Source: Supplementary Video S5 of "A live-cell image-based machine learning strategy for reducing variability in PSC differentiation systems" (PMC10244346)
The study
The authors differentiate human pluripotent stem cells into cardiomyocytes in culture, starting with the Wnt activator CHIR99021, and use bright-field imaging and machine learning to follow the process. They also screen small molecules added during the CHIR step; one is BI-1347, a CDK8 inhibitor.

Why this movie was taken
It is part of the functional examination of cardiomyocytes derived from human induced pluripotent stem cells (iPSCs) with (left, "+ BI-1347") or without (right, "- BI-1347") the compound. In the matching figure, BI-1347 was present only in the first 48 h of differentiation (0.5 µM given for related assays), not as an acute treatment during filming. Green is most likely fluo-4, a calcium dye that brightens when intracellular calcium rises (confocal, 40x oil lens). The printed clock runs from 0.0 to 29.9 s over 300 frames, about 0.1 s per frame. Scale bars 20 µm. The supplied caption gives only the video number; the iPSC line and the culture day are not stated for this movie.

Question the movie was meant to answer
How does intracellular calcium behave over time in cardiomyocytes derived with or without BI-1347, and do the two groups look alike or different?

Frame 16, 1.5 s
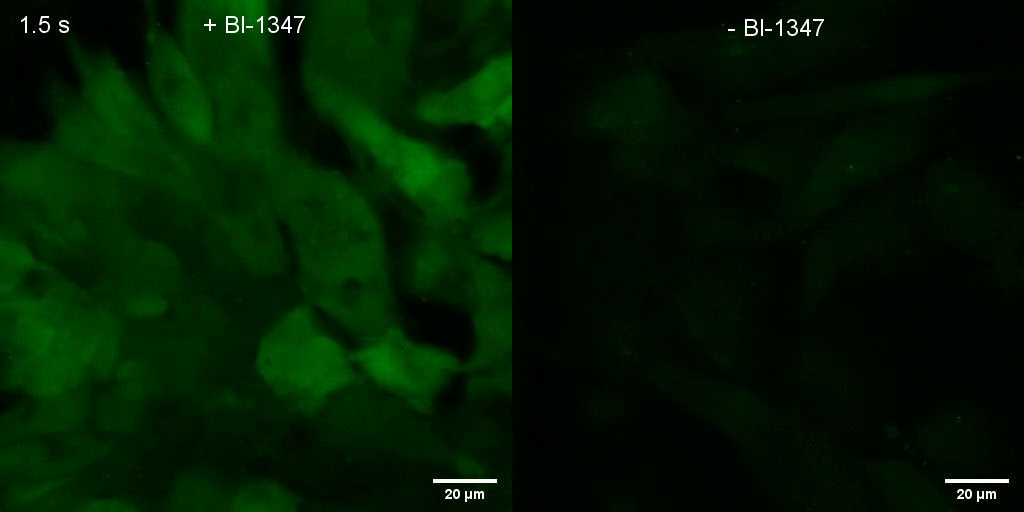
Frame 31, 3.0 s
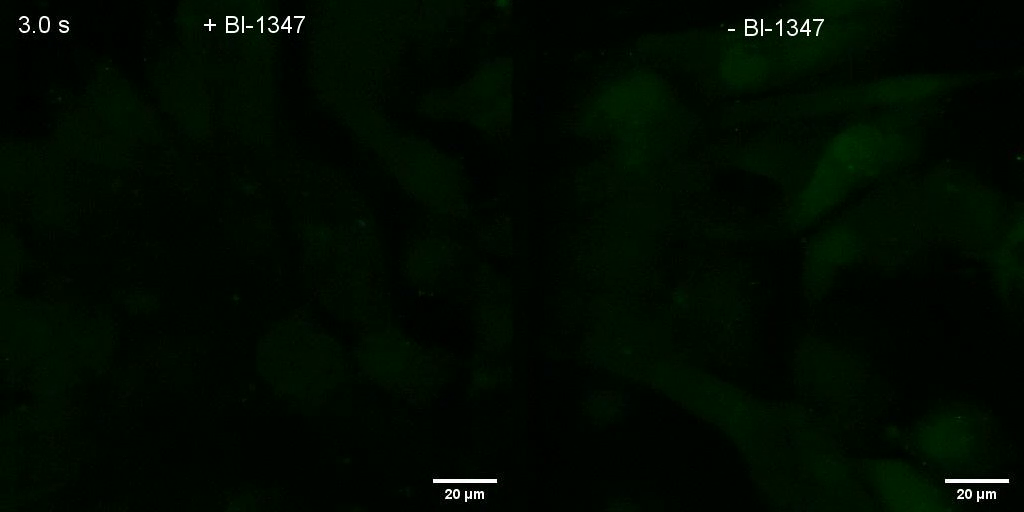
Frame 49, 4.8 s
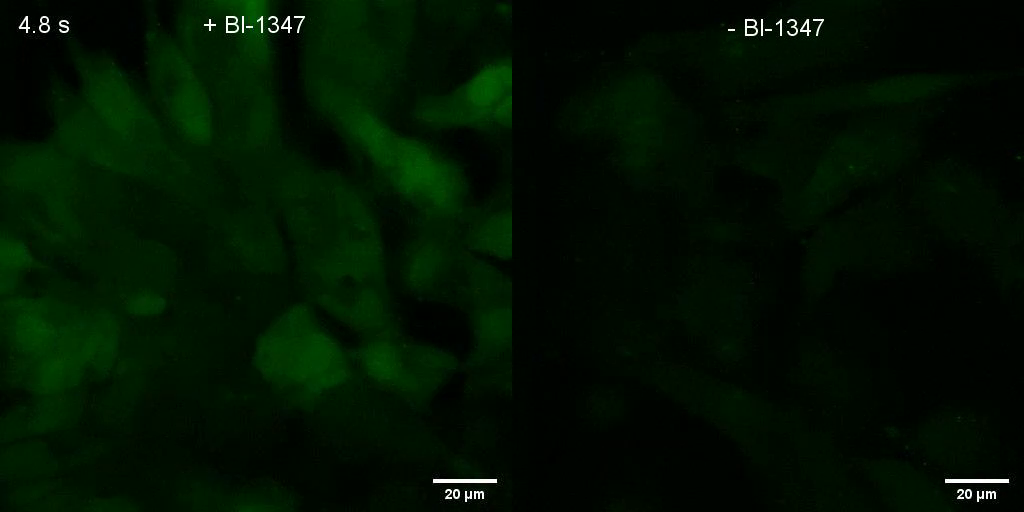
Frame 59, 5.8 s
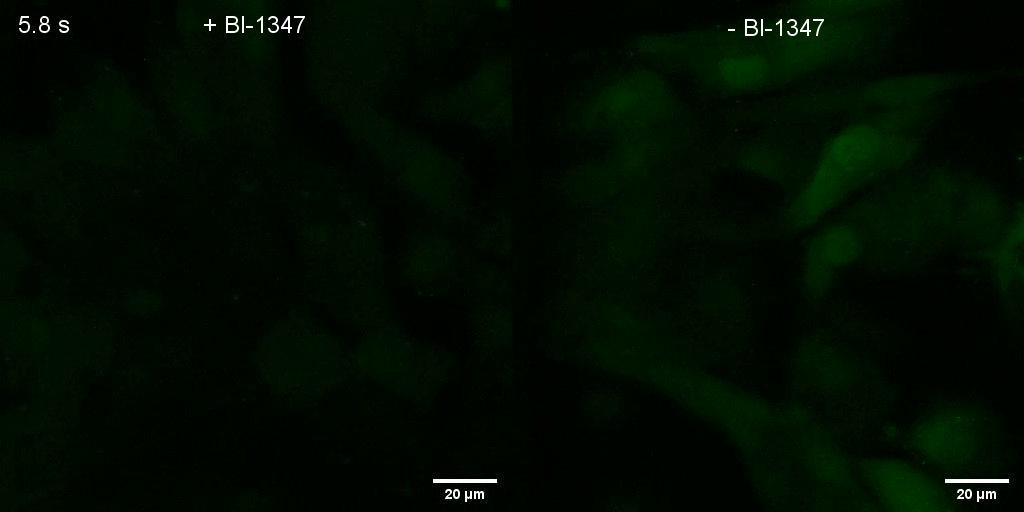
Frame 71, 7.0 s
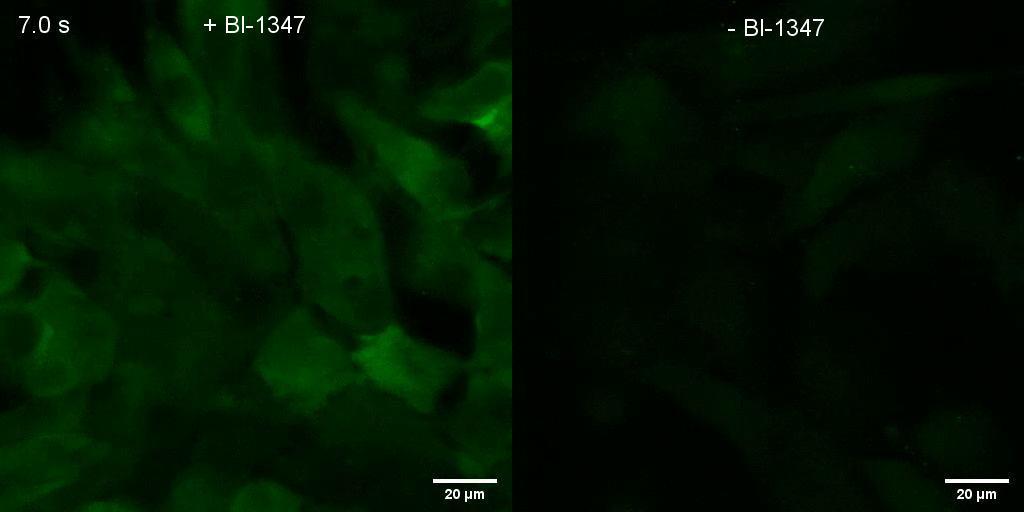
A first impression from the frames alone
BI-1347-derived cells hold the calcium transient longer, but final decay is similar. Seen: on every beat the BI-1347 field peaks about 0.4 s after the upstroke and stays above half height for about 0.9 s. The untreated field peaks within about 0.2 s and lasts about 0.6 s. The late decay constants are close, about 0.38 and 0.36 s. Established: SERCA and sodium-calcium exchange mainly shape decay, while calcium entry and release shape the plateau. Inference: prolonged entry or release, perhaps under a longer action potential or with a different subtype mix, fits better than slower removal. The drug was present only in the first 48 h, so a real effect would be a lasting trace of early CDK8 inhibition. One field per group cannot show that.

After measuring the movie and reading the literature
Longer calcium pulses in one drug-derived field
In this movie the one field of heart cells made with BI-1347 keeps calcium high about 1.5 times longer per beat than the one untreated field, but the paper's own example traces do not repeat this and seem to reverse it, so a lasting drug effect is not supported.

The tests that would decide a drug effect are missing: several fields and batches per group, matched pacing, voltage or channel block. The one outside check, Fig. 6l, does not repeat the finding. The movie holds one field per group.

What is seen. Each heartbeat raises calcium in a cardiomyocyte; pulse length reflects entry, release and clearance (established). All 10 beats of the BI-1347-derived field are wider than all 9 of the untreated field: half-width 0.90 against 0.61 s. The peak comes 0.45 against 0.17 s after half-rise, and late decay constants are alike, 0.37 and 0.36 s. All 18 treated regions exceed all 15 untreated ones, and all four quadrants of each field agree. Finer blocks overlap somewhat, and local decay varies widely, more so in the untreated field. So the first reader's observation is right for these two fields.

What is not the cause. Bleaching, repeated frames and rate do not account for it. Dye saturation is harder: the treated signal is larger, and under extreme settings it can equalise the widths. It does not delay the peak, and regions with matched brightness change still differ, 0.89 against 0.60 s. A hidden difference in frame interval cannot be fully excluded, since only one clock is printed; scan rows did not settle it.

Why the drug reading is not supported. In Fig. 6l, read by eye, 5 treated beats average 0.65 s and 4 untreated beats 0.78 s, with about 0.08 s reading error. The treated pulse is not longer there and probably shorter. That is again one trace per group, at another rate. Example action potentials, one per group, are similar; calcium-current curves overlap, n = 15-16. The reader's narrower point, that the extra width lies at the top rather than in the late tail, holds as description; its cause is untested.

Best account, inferred, about 70%: variation between cultures or fields, a kind of variation reviewed in PMC12866806 and noted within single lines in PMC10076390. Against it, quadrants within a field vary far less than the gap, and between-field spread was never measured.

The authors call the groups basically identical and plot traces. Supplementary Fig. S13 was unavailable, so pooled values may exist. A small remnant, a more dome-like treated pulse in both recordings, is post hoc; I give it 6%. No paper found ties CDK8 inhibition to cardiomyocyte calcium kinetics.

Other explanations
1. Lasting trace of early CDK8 inhibition on entry, release or action potential, about 8%. Seen for: the movie gap; widening at the top rather than in the late tail fits longer entry or release. Against: Fig. 6l; example action potentials, one per group, by eye 0.37 vs 0.34 s at 0 mV; ICa curves overlap, n = 15-16. AP and ICa are not from these fields.
2. Subtype or maturation mix differing by group, about 7%. For: SLN looks lower in +BI columns, though one -BI replicate is also low. Against: the other subtype and channel genes overlap, 3 replicates each. No subtype stain of the field.
3. Dye saturation as main cause, about 6%. For: peak F/F0 7.2 vs 4.1; 4- to 8-fold larger calcium with untreated kinetics can widen the pulse to 0.77-0.93 s, and a fixed Fmax/F0 of 8 makes the inverted widths equal (0.47 and 0.50 s). Against: simulated peak time stays near 0.14 s, not 0.45 s; at Fmax/F0 of 10-15 a gap remains; at matched dF/F0 of 2-3, 201 +BI blocks are 0.89 s and 890 -BI blocks 0.60 s. Fmax was not measured, so a partial share is possible.
4. Unequal frame interval hidden by one clock, about 5%: similar tails argue against it, scan rows are indecisive. It would not easily give a 2.6-fold change in peak time with the same tail.
5. Other (rate, nuclear lag, motion, bleaching), about 4%: periods are close; flat regions differ too; width stable as amplitude falls. Motion was not tracked.

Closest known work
PMC10244346 (source, opened): same comparison and dye; Fig. 6l does not show the longer +BI pulse. 
Nearest outside paper, PMC12866806 (opened, passages): review of iPSC-cardiomyocyte variability, about 400% spread in AP duration over 18 lines, batch effects, advice to match or pace rate. Same: baseline variation can exceed 1.5-fold. Differs: mainly between lines, AP rather than calcium, no CDK8.
PMC10076390 (opened, passages): same donor and line can vary widely; calcium removal changes with culture age. Differs: no CDK8.
PMC9950567 (opened, passages): two iPSC origins with near-identical AP durations and no significant calcium-amplitude difference. It speaks mildly against variation being inevitable.
Left as new: only this pair of numbers. Searches on CDK8/BI-1347 and cardiomyocyte calcium found no matching title or abstract.

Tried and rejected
Repeated frames, clipping and bleaching: do not explain the width. Dye saturation: can match width under extreme settings, not the late peak. Nuclear contamination: regions differ throughout, but cells were not outlined by hand. Within-field variation by quadrants: too small to explain the gap, which counts against a purely local-patch account. Frame-interval check by scan rows: indecisive. Video S4 as replicate: no groups. Supplementary PDF: unavailable.

